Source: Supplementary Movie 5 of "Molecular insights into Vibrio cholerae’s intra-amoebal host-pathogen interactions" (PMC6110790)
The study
The authors infect the aquatic amoeba Acanthamoeba castellanii with wild-type or mutant V. cholerae and use microscopy to ask which bacterial factors matter during the infection. The amoeba has a motile feeding form (trophozoite) and a double-walled resting form (cyst). The bacteria can live in its contractile vacuole, the organelle that expels excess water.

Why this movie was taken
It is part of the tests of flagellum-based motility. Amoebae were infected with a 1:1 mixture of wild-type bacteria (dsRed, red) and ΔflaA bacteria (GFP, green), which lack the major flagellin and are non-motile. An amoeba with both strains in the same contractile vacuole was followed by time-lapse confocal microscopy in artificial seawater medium. Panels: red channel top left, green top right, transmitted light bottom left, merge bottom right (red-green overlap looks yellow). Filming began 15 h after bacteria and amoebae were first mixed; the printed clock runs from 0 to about 6.57 h. Frame interval not stated. Scale bar 10 µm.

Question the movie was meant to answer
Where are the wild-type and non-motile bacteria over time in a shared host, and do the two strains differ?

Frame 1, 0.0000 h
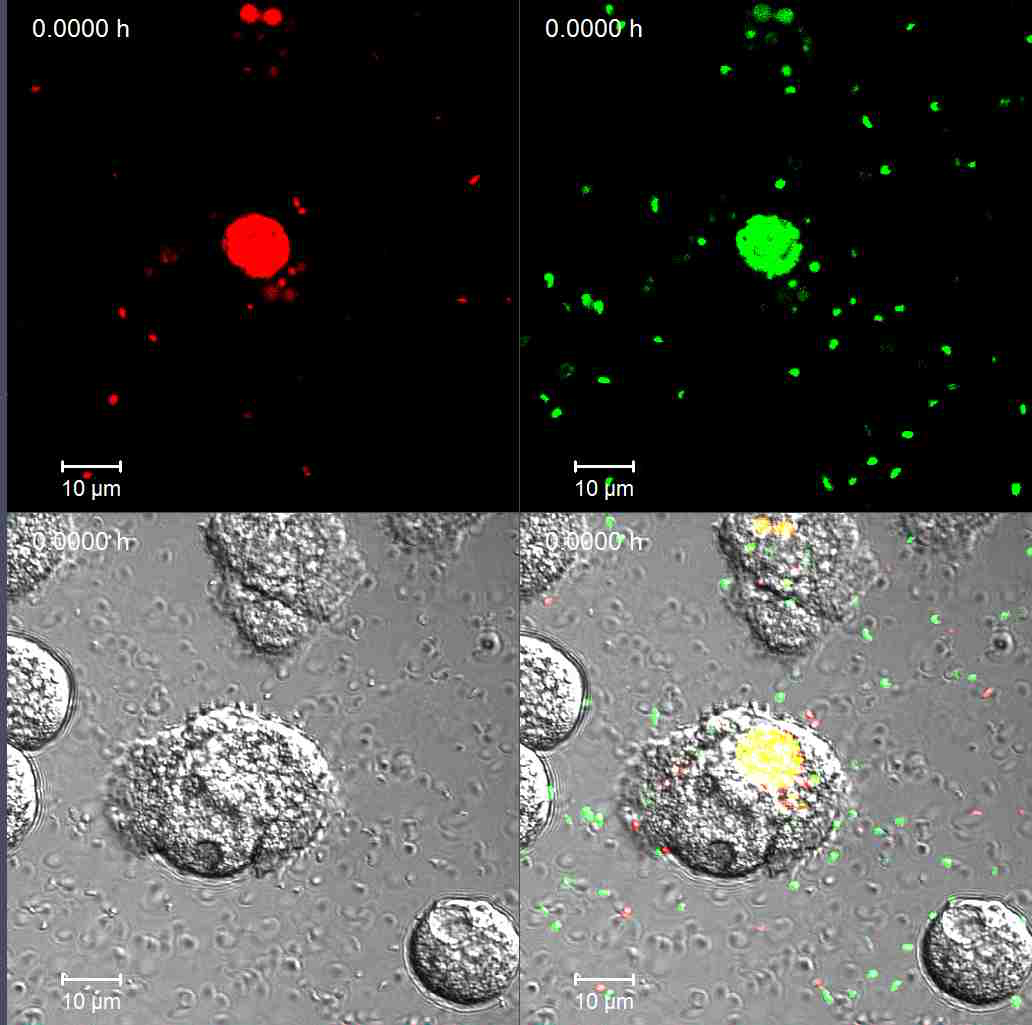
The central Acanthamoeba is a feeding trophozoite, still bearing spiny acanthopodia, and it already houses both V. cholerae strains packed together in one round compartment about 11 µm across. The dsRed wild type and GFP ΔflaA signals fill nearly the same area, so neither strain is excluded. Both signals look saturated, so their ratio cannot be read.

The study identifies this niche as the contractile vacuole. In amoebae this organelle normally gathers excess water from the cytoplasm, fuses with the plasma membrane and expels its contents; in seawater the osmotic load is lower, so it probably cycles slowly. Bacteria that escape digestion in food vacuoles can settle and multiply there. Smaller spots beside the vacuole may be bacteria in phagosomes, and the amoeba above holds two small mixed compartments of its own. The smooth, round neighbours are probably encysting or encysted.

Sharing one vacuole exposes both strains to the same host conditions, so later differences in position should point to motility. Both reached this compartment by 15 h, so swimming is not strictly required for entry. Outside, GFP cells outnumber dsRed cells in this plane, perhaps because non-motile bacteria settle while swimmers leave focus. The test is what happens to each strain if the vacuole or host fails.

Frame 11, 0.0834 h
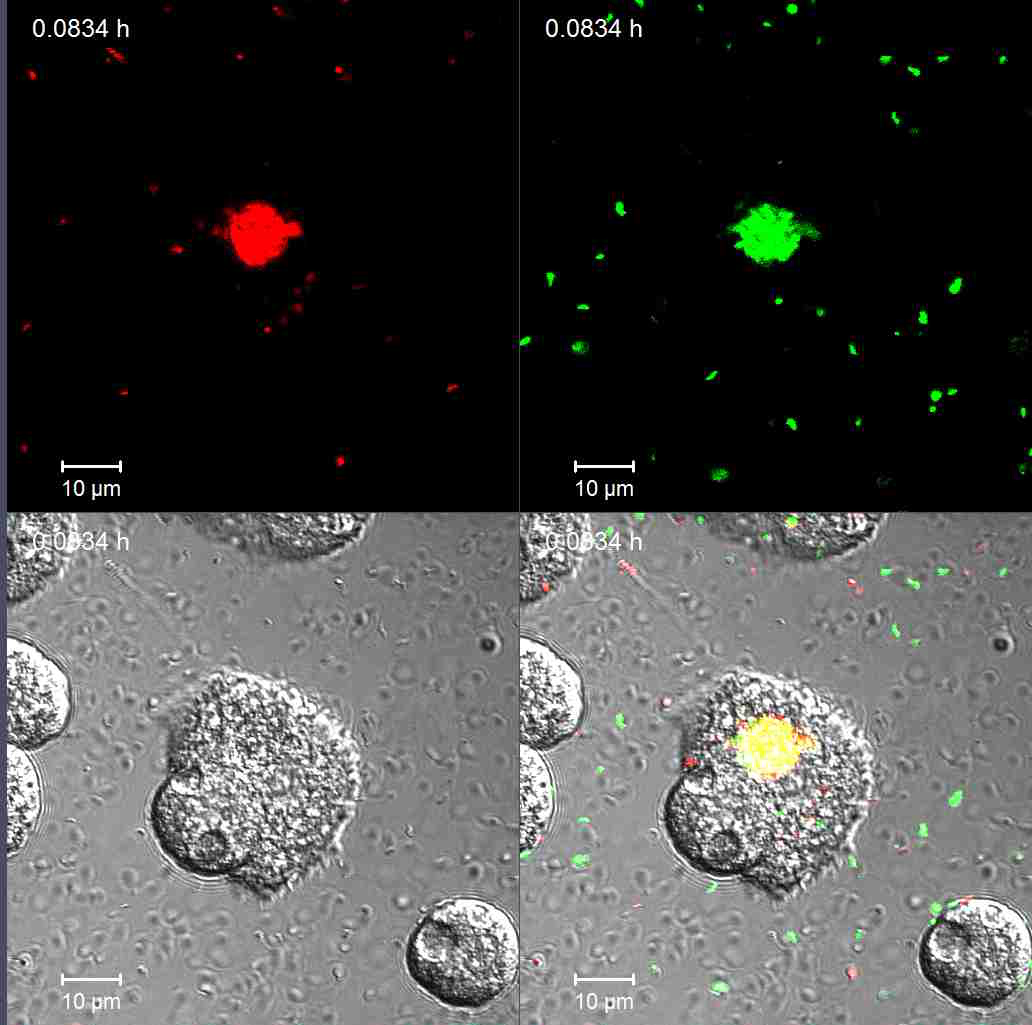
The infected trophozoite is still alive and motile: within five minutes it flattens and advances, its granular cytoplasm spreading out behind a spiny front. This exposes a smooth, haloed round body at its rear, which is probably a separate rounding or encysted amoeba that it overlapped, so the earlier outline likely combined two cells. The neighbouring trophozoite has crawled largely out of view, carrying its mixed compartments with it.

Inside the host, the bacteria-filled vacuole keeps roughly its size, but in the last two minutes its smooth dsRed edge turns ragged and sends a short lobe sideways. ΔflaA signal appears faintly in the same lobe, so motility alone does not explain it. The vacuole may be deforming under cytoplasmic flow or touching smaller bacteria-bearing vesicles; early leakage is possible, but bacteria have not spread through the cytoplasm. Outside, even non-motile ΔflaA cells change position, so drift must be separated from swimming.

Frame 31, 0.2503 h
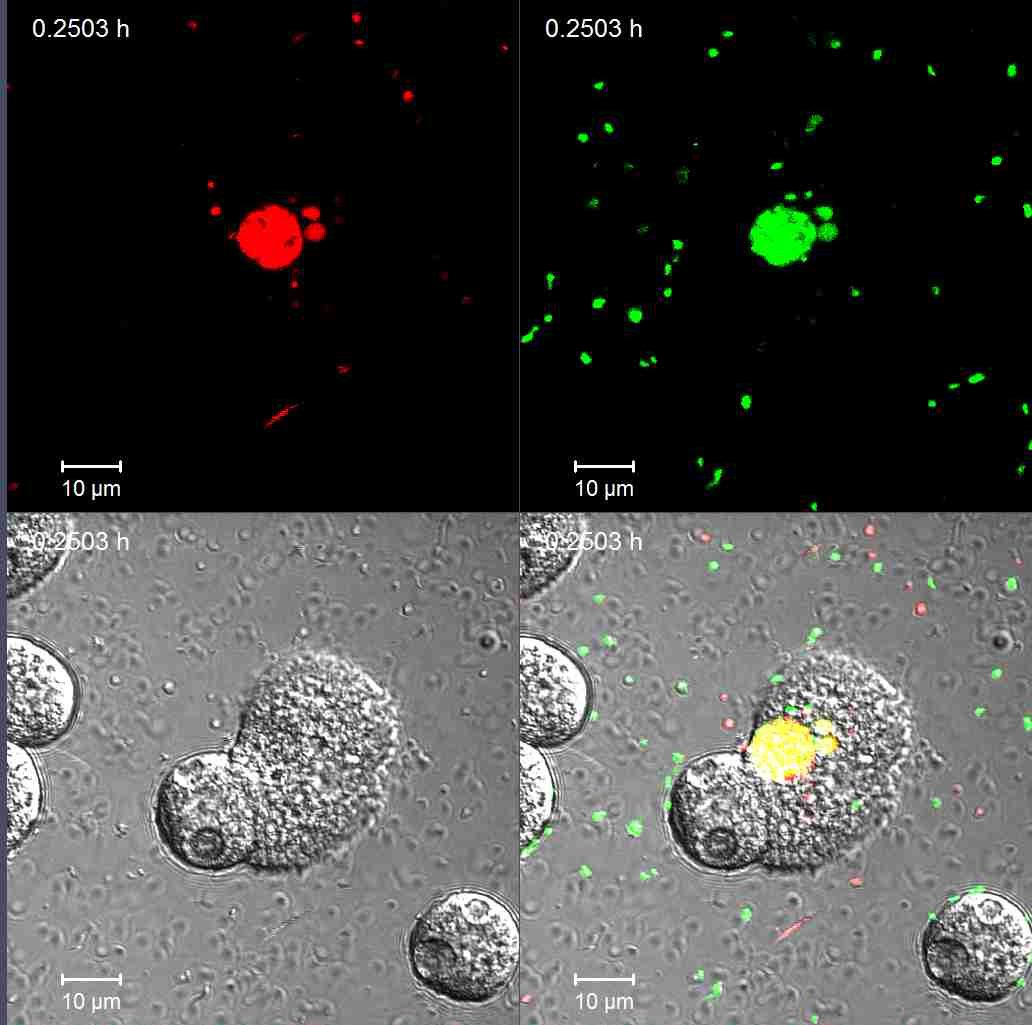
The ragged lobe resolves into small, round satellite compartments, which makes leakage less likely. One about 3 µm across stands clear of the main vacuole within minutes; by the end two lie against it, each carrying both dsRed wild type and GFP ΔflaA. The sharp outlines suggest membrane-bound vesicles. They may have budded from the vacuole, or be phagosomes or tributary vesicles docking with it; the sequence shows separation and return, but no clear fusion. Because both strains share the vesicles, host membrane traffic and cytoplasmic flow probably move them, not flagella.

The main vacuole neither empties nor clearly grows, so no expulsion has occurred. As the trophozoite creeps away from the stationary round body, which supports that body being a separate cell, the vacuole lags toward the rear, where Acanthamoeba usually carries it.

Outside, some dsRed cells now leave long streaks, probably because they swim during the scan, while ΔflaA cells remain compact spots that drift.

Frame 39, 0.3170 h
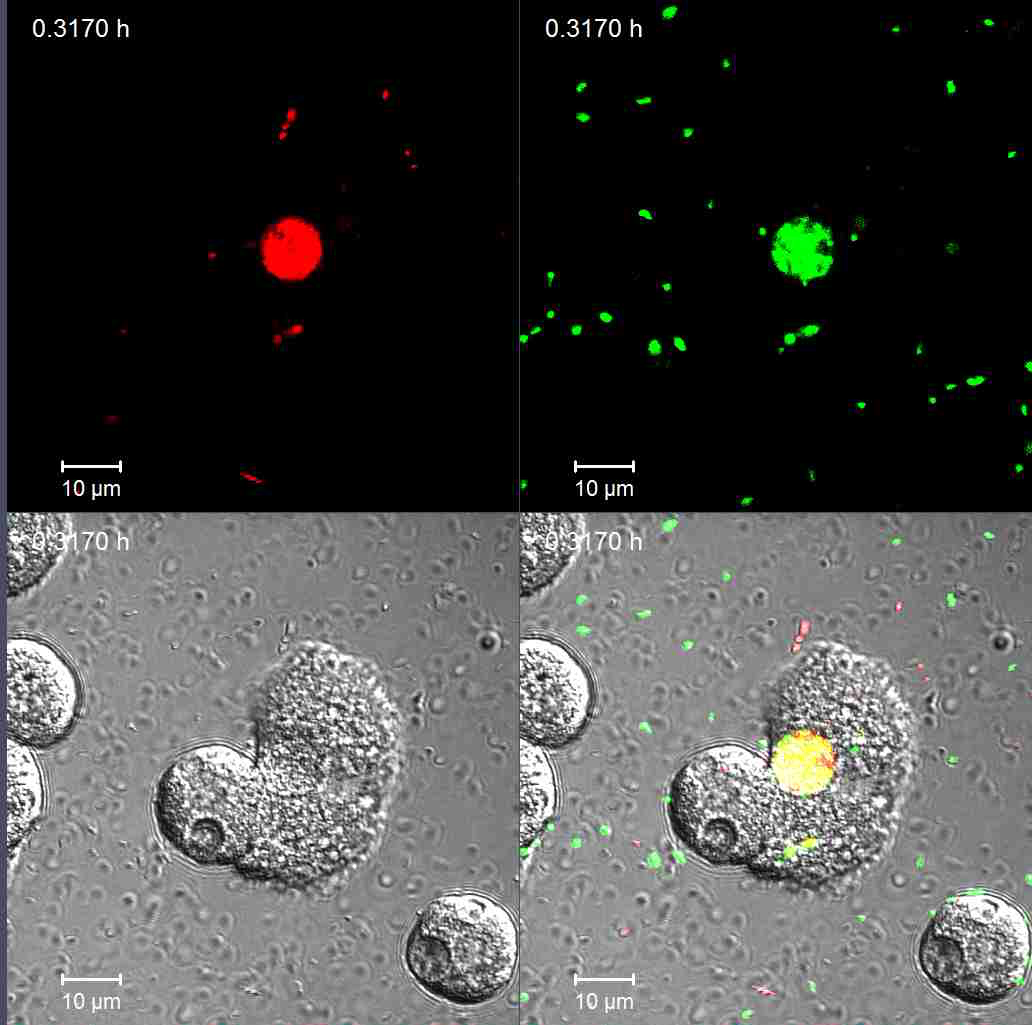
The two satellite vesicles leave the main vacuole's flank within about three minutes. One dims as it moves outward, so it probably left the focal plane; the other still touches the vacuole before disappearing. That second vesicle may have fused, but a 3 µm vesicle would add only about 2% to the vacuole's volume, too little to show here. No burst of bacteria enters the cytoplasm. Small spots carrying both markers appear deeper in the host by the end, probably other vesicles, or the same ones carried there by cytoplasmic flow.

Inside the vacuole, a first difference between strains may be emerging: dsRed wild type fills a smooth disc, while ΔflaA leaves gaps that change from minute to minute. The contents are therefore probably loose enough to mix, with non-motile cells clumping and swimmers filling the spaces, although saturated dsRed could hide similar gaps.

The trophozoite retracts its trailing edge, curving around the round body, and the vacuole follows a few micrometres. The host is still motile, and the vacuole has not emptied.

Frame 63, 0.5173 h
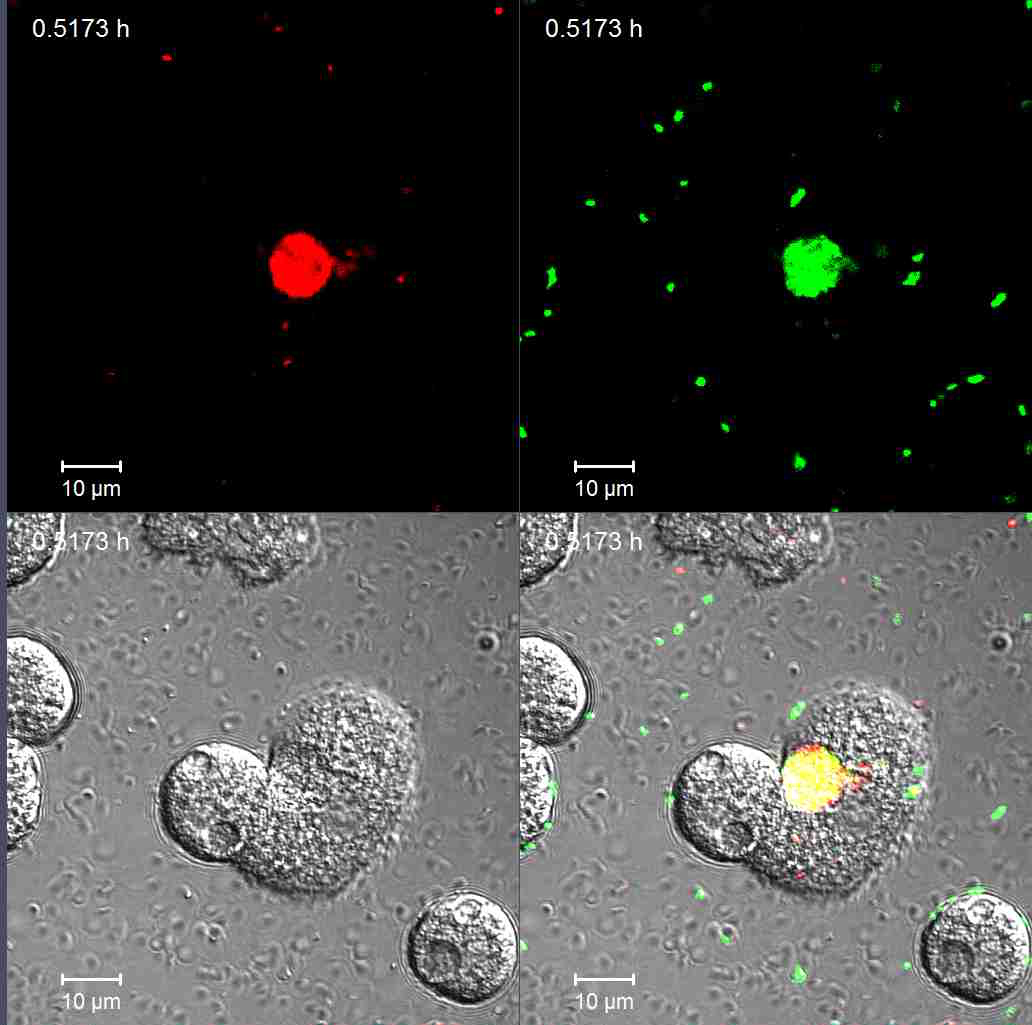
The vacuole holds its contents: over twelve minutes it stays about 11 µm across and shifts only some 3 µm within the host, with no sign of expulsion. ΔflaA now fills the disc almost as completely as wild type, so the gaps noted earlier were probably transient mixing or clumping, not a lasting strain difference.

Vesicle traffic continues around it. About halfway through, two compact mixed compartments appear deeper in the cytoplasm, then leave the plane within two minutes. Later a fuzzy lobe forms on the vacuole's front-facing side, with brighter dsRed than GFP. It may be another docking vesicle; because earlier lobes resolved into vesicles, it is weak evidence for wild-type escape.

The trophozoite barely advances and still curves around the round body, whose internal vacuoles rearrange, suggesting that cell is alive and not yet a dormant cyst. A row of ΔflaA cells stays fixed along another round amoeba's edge, so holding on there does not require a flagellum. A new trophozoite crawls into view with only small dsRed spots.

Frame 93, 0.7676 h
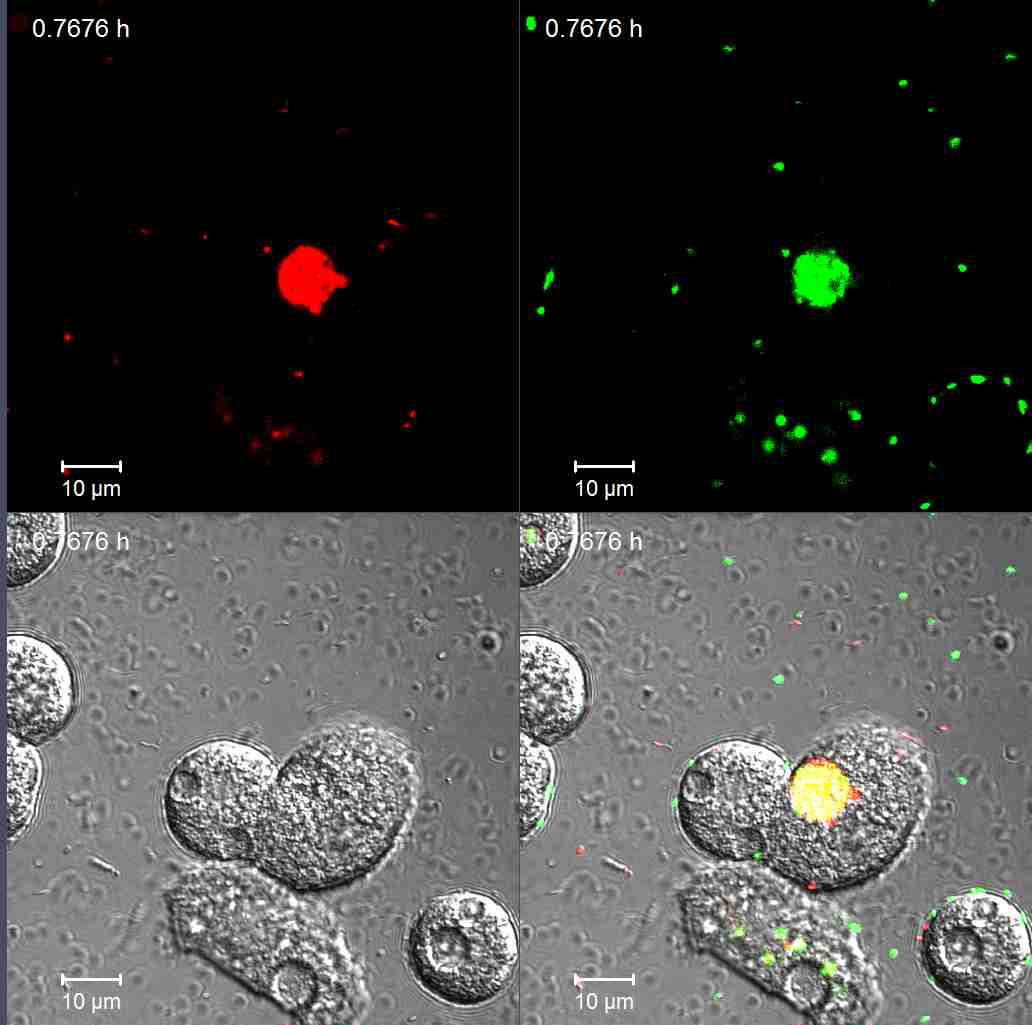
The infected host is pulling in: its broad, fuzzy sheet becomes a smaller, more domed body with a sharper, haloed lower edge. This may be a pause in crawling or the start of rounding toward encystment, and it is too early to tell which. The bacteria-filled vacuole stays about the same size and is not expelled.

About five minutes in, a mixed vesicle stands clear of the vacuole's front-facing side, then disappears within two minutes, which supports vesicle traffic as the source of the earlier lobe. Short knobs then persist on that side, strong in dsRed but faint in GFP. They could be wild-type-rich vesicles or wild-type cells pressing outward, though unequal detection of the two markers could also explain them.

In the last few minutes a trophozoite crawls in beside the host, advancing about 10 µm in two minutes. It carries several small, separate compartments, most with GFP and weaker dsRed, probably phagosomes, while a larger round organelle holds no bacteria. Ingesting both strains therefore need not produce one large shared niche.

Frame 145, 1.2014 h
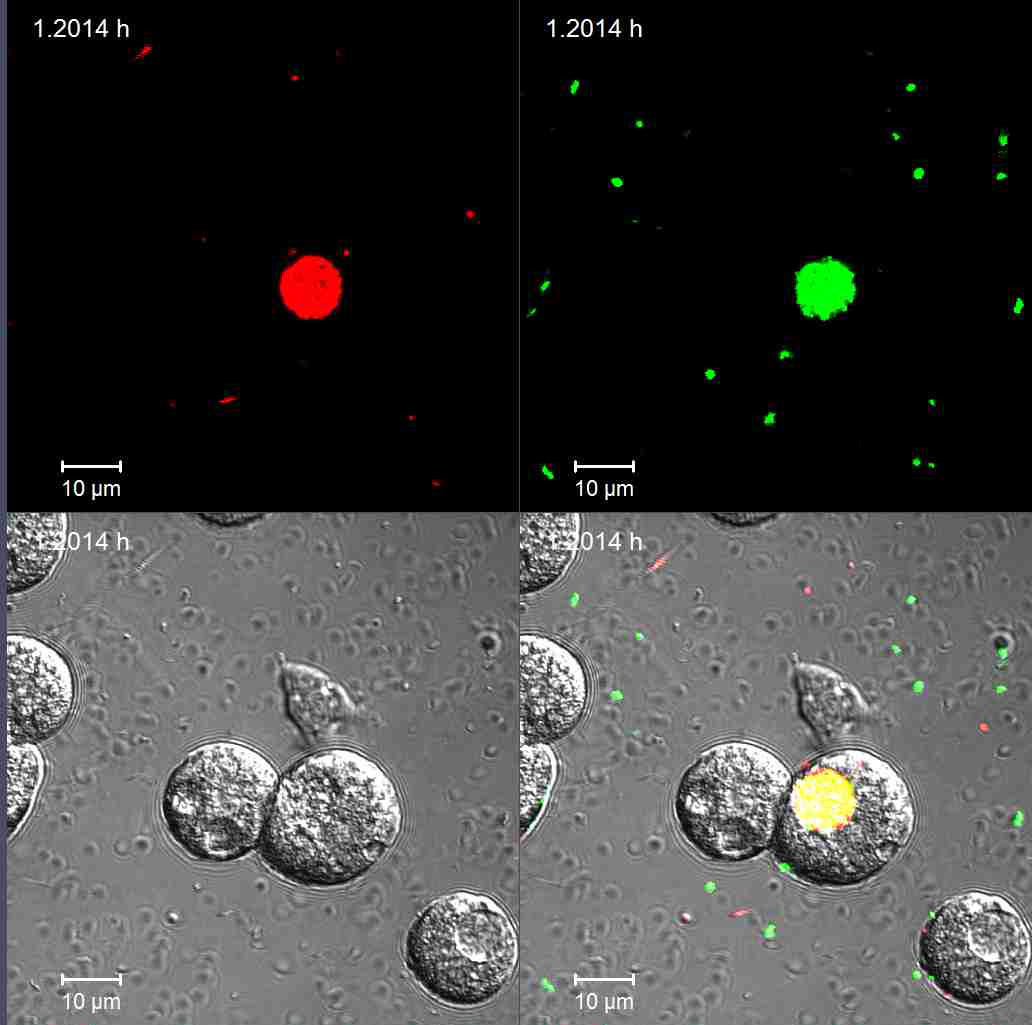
The infected trophozoite stops crawling and rounds up over about 25 minutes, withdrawing its spiny fringe and broad front into a smooth, haloed sphere some 24 µm across. This tips the earlier uncertainty toward encystment, in which Acanthamoeba rounds before building its walls. No double wall is visible yet, so this is probably a precyst at most, and reversible rounding remains possible.

The vacuole comes through the reshaping almost unchanged, at about 10 to 11 µm, and keeps both strains. The dsRed-rich knobs have gone and its outline is now nearly circular, arguing against sustained wild-type escape. They were more likely transient vesicles, though a few tiny dsRed spots remain near the rim. ΔflaA again fills the disc, so flagella still make no clear difference to position inside.

The neighbouring trophozoite climbs over the pair without visibly disturbing the vacuole. It, or a similar cell, then leaves with its mixed compartments. A smaller amoeba, without obvious bacterial compartments in this plane, reaches the now rounded host.

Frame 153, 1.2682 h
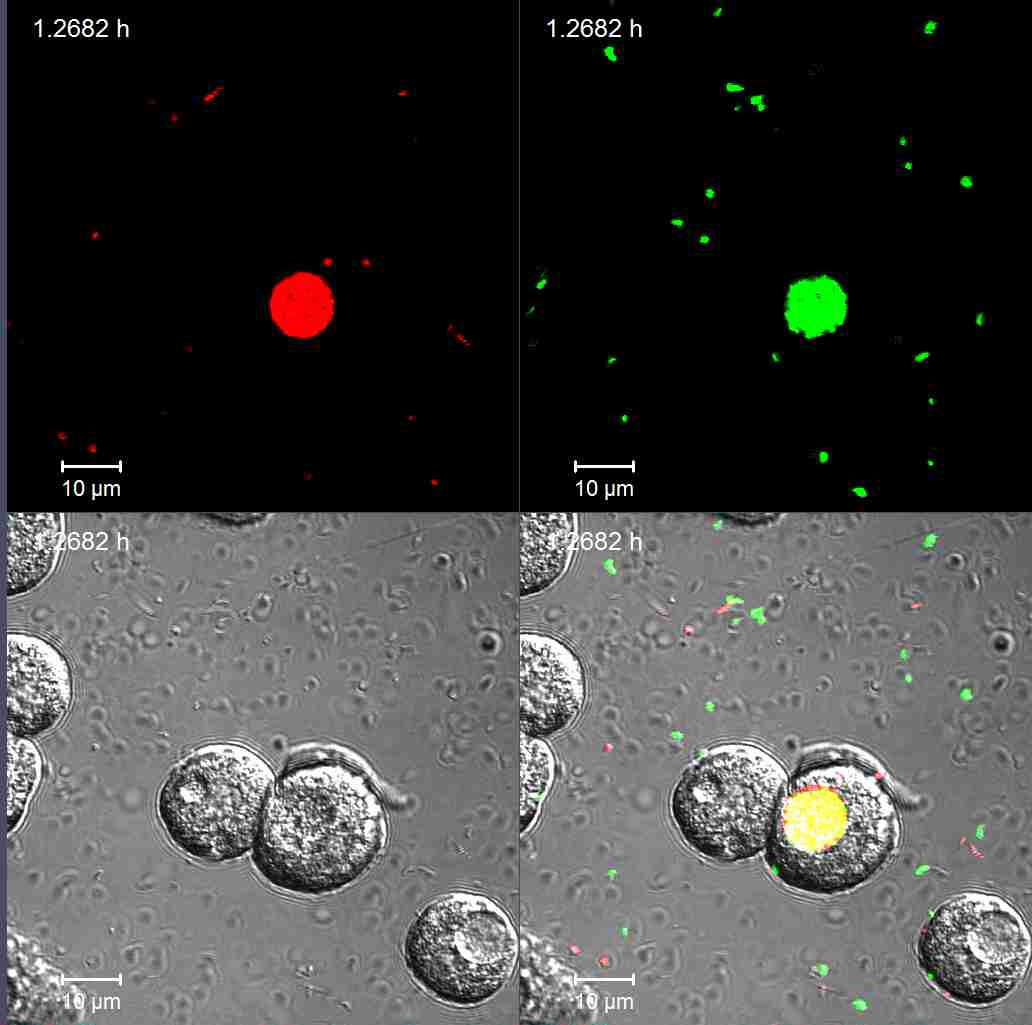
The rounded host is jostled but not breached. A small trophozoite reaches it and, within about four minutes, flattens from a compact wedge into a thin crescent over its upper surface, trailing a narrow extension. This fits crawling over an obstacle; nothing shows it engulfing the host. The host shifts about 2 µm away, and the vacuole moves about 3 µm the same way, so it is mostly carried along, perhaps by pushing. The host still shows no double wall.

The vacuole stays about 11 µm wide with both strains inside. Its dsRed edge is smooth, whereas its GFP edge is scalloped on the scale of single bacteria, with dsRed extending slightly beyond. Swimming wild type may blur into a disc while ΔflaA cells stay put, although detector saturation could also do this.

One ΔflaA cell at the junction with the neighbouring round amoeba moves with the host, so it is probably attached. That neighbour's internal vacuoles keep rearranging, which supports it being alive.

